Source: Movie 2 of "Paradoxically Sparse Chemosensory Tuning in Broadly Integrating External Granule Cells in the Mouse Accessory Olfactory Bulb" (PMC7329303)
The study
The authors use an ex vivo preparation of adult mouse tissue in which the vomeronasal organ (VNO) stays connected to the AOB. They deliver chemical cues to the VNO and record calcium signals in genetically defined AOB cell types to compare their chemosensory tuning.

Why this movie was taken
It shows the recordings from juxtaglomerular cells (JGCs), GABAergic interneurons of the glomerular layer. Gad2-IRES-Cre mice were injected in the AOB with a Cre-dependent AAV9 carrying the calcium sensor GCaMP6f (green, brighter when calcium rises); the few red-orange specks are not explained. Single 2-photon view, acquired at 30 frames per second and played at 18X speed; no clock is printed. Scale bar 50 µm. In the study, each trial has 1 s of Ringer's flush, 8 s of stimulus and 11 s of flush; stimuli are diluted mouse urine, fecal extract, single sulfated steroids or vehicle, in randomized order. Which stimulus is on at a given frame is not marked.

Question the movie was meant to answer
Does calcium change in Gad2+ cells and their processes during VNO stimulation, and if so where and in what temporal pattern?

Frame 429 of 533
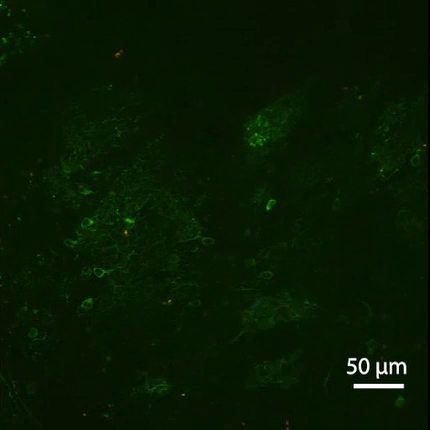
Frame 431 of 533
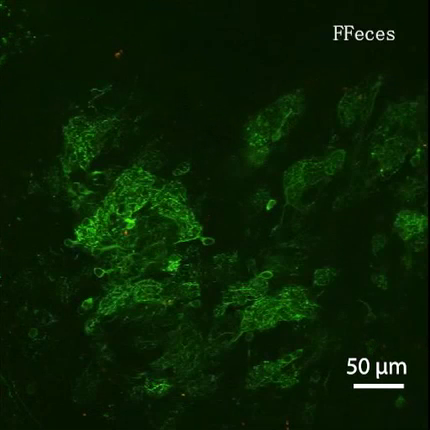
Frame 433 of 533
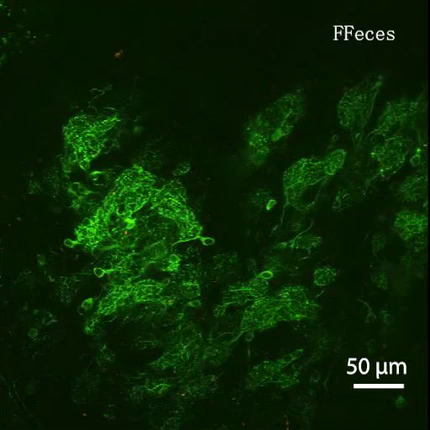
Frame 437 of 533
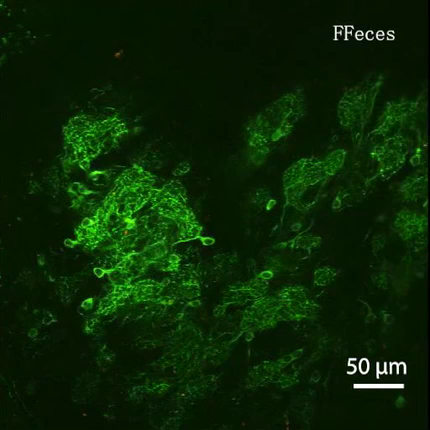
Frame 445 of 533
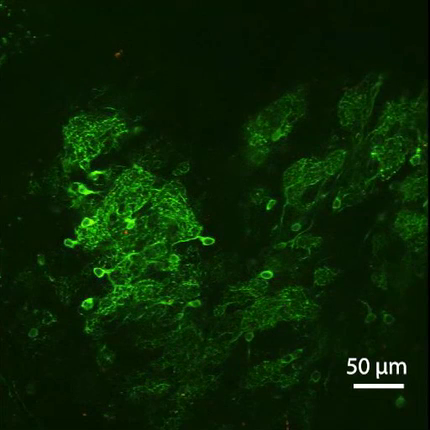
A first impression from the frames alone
Strong fecal drive shifts calcium from tufts to cell bodies. Seen: tufts fill by 431-433, ring-like somata keep gaining to about 445 while tufts already dim, then most somata outlast the tufts. Weaker cues usually light tufts with little somatic change. Inference: tufts may work as local GABA-releasing units until strong input recruits spiking and cell-wide output. Slower calcium handling in a larger soma explains part of the lag, but not why weaker cues leave most somata unchanged.

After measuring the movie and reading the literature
Cell bodies lag their branches during fecal response
In one trial with a strong fecal cue, all 11 inhibitory cell bodies paired with a nearby patch of branches peaked later (by about 4-5 seconds) and stayed bright longer than that patch, but the movie cannot show whether this is slow calcium handling or a switch to whole-cell activity.

What the movie cannot test comes first. It has one fecal trial, no concentration series, no spike recording and no channel block, so it cannot say whether strong drive switches these inhibitory cells from local to cell-wide output.

What is seen is an order of events in that trial. Tufts fill within about two seconds, while ring-shaped cell bodies go on brightening and then fade more slowly. In 11 of 11 somata paired with a nearby tuft patch, the soma reaches 90% of peak later, median 4.7 s, and in 11 of 11 it retains more signal afterwards. In two of two somata with a visible dendrite, the dendrite leads its own cell body. Motion, splicing and saturation do not explain this.

The contrast with weaker cues is not established. Large tufts rise in only 21 of 130 weaker tuft-trials, against 15.1 in time-shifted windows. Somata show no overall locking, 25 of 140 against 25.4, with a small excess once two spontaneously active cells are removed. One small tuft is clearly driven, 9 of 10 trials, but its cell bodies could not be identified. I had first counted several somatic rises as cue responses; this control, and rises in the vehicle trial, removed that argument. The source paper, averaging repeats, does score 113 of 203 JGC bodies as steroid responsive and plots one with a strong Q1570 response.

The best explanation is slower somatic calcium. A single low-pass filter of the tuft trace fits the fecal response in 11 of 11 pairs, R2 0.88-0.98, and in one spontaneously active soma its own decay agrees with the fitted constant. One mitral and one external granule soma also climb through a constant imposed train. Yet the account is incomplete: fitted on the rise alone, the filter predicts the decay better than the raw tuft in 10 of 11 somata but with errors up to 35% of peak. Prolonged firing in some cells remains possible.

Scaling does not decide the matter. Weak-trial somatic change is 0.41 of the value predicted from feces; tuft-to-tuft prediction, equally filtered, gives 0.52, and the difference includes zero. Mitral cells in Movie 1 share longer persistence for feces only, without a significant lag.

The paper does not compare tufts with somata in Figures 1, 3 or 5. Faster dendritic than somatic calcium is known in hippocampal neurons. What remains new is that ordering in this cell type, a new case of a known kind.

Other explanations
1. Threshold recruitment of somatic spiking by strong drive (first reader), about 15%. For: somatic gain in weak trials 0.41 of fecal gain; somatic rises not locked to weaker cues overall. Against: the tuft-tuft control shows a similar shortfall, interval of the difference includes zero; power-law exponents exceed 1 in only 3 of 11 pairs; the paper scores 113 of 203 JGCs as steroid responsive. The needed tests, patching with sodium-channel block and a concentration series, cannot be run here.
2. Prolonged firing or plateau potentials in some somata, about 15%. For: decay outlasts the rise-fitted filter in several cells. Against: plateaus are reported mainly in Calb2 JGCs, Gad2 JGCs being mostly regular spiking.
3. Mixed processes: tuft ROIs sum many cells, and paired tufts may not belong to the soma. For: matched slope 0.41, mismatched 0.18; patches within one cluster disagree. Likely contributes to the gain result; does not explain the lag in the two soma-dendrite pairs.
4. Artefact (motion, saturation, splice): not supported. Unknown display scaling cannot reorder peaks.

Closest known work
Nearest: PMC9795003 (opened), cultured hippocampal neurons; depolarization-evoked calcium develops faster in dendrites, larger and slower in the soma. Same ordering; left as new is only that it is seen in Gad2+ AOB juxtaglomerular cells under VNO stimulation.
PMC6175855 (opened): main bulb; near-identical glomerular neuropil signals with fewer responding interneuron bodies under optogenetic drive. There neuropil is treated as mostly sensory axons, here as Gad2+ processes.
PMC6712203 (opened): AOB JGC patch recordings; no sensory imaging.
PMC8460249 (opened): cockroach spiking interneurons give uniform glomerular calcium, nonspiking ones glomerulus-specific signals; similar idea of local versus global units, different animal.
PMC3578271 and PMC6397951 (opened): main-bulb juxtaglomerular odor responses and latencies; no tuft-soma lag in the passages read.

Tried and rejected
My first reading, that several somata respond to single weaker cues in this movie, was dropped: over all 14 somata aligned rises equal shifted ones (25 vs 25.4 above 5 counts; 13 vs 13.0 above 10), and s6 and s11 rise in the vehicle trial. A small excess survives without s2 and s11 (7 vs 3.7 above 10). Per-cell slopes in a check were discarded because detrending leaked the fecal response; a check replaces them. The A7010 trial was rejected as a repeat: it rides on the fecal decay and most tufts and several somata re-peak together near 471. Movie 1 pixel maps suggested late somata, but ROI timing was not significant. Seven literature searches found no tuft-soma timing in AOB JGCs. A check stopped on an error and was rerun as a check.

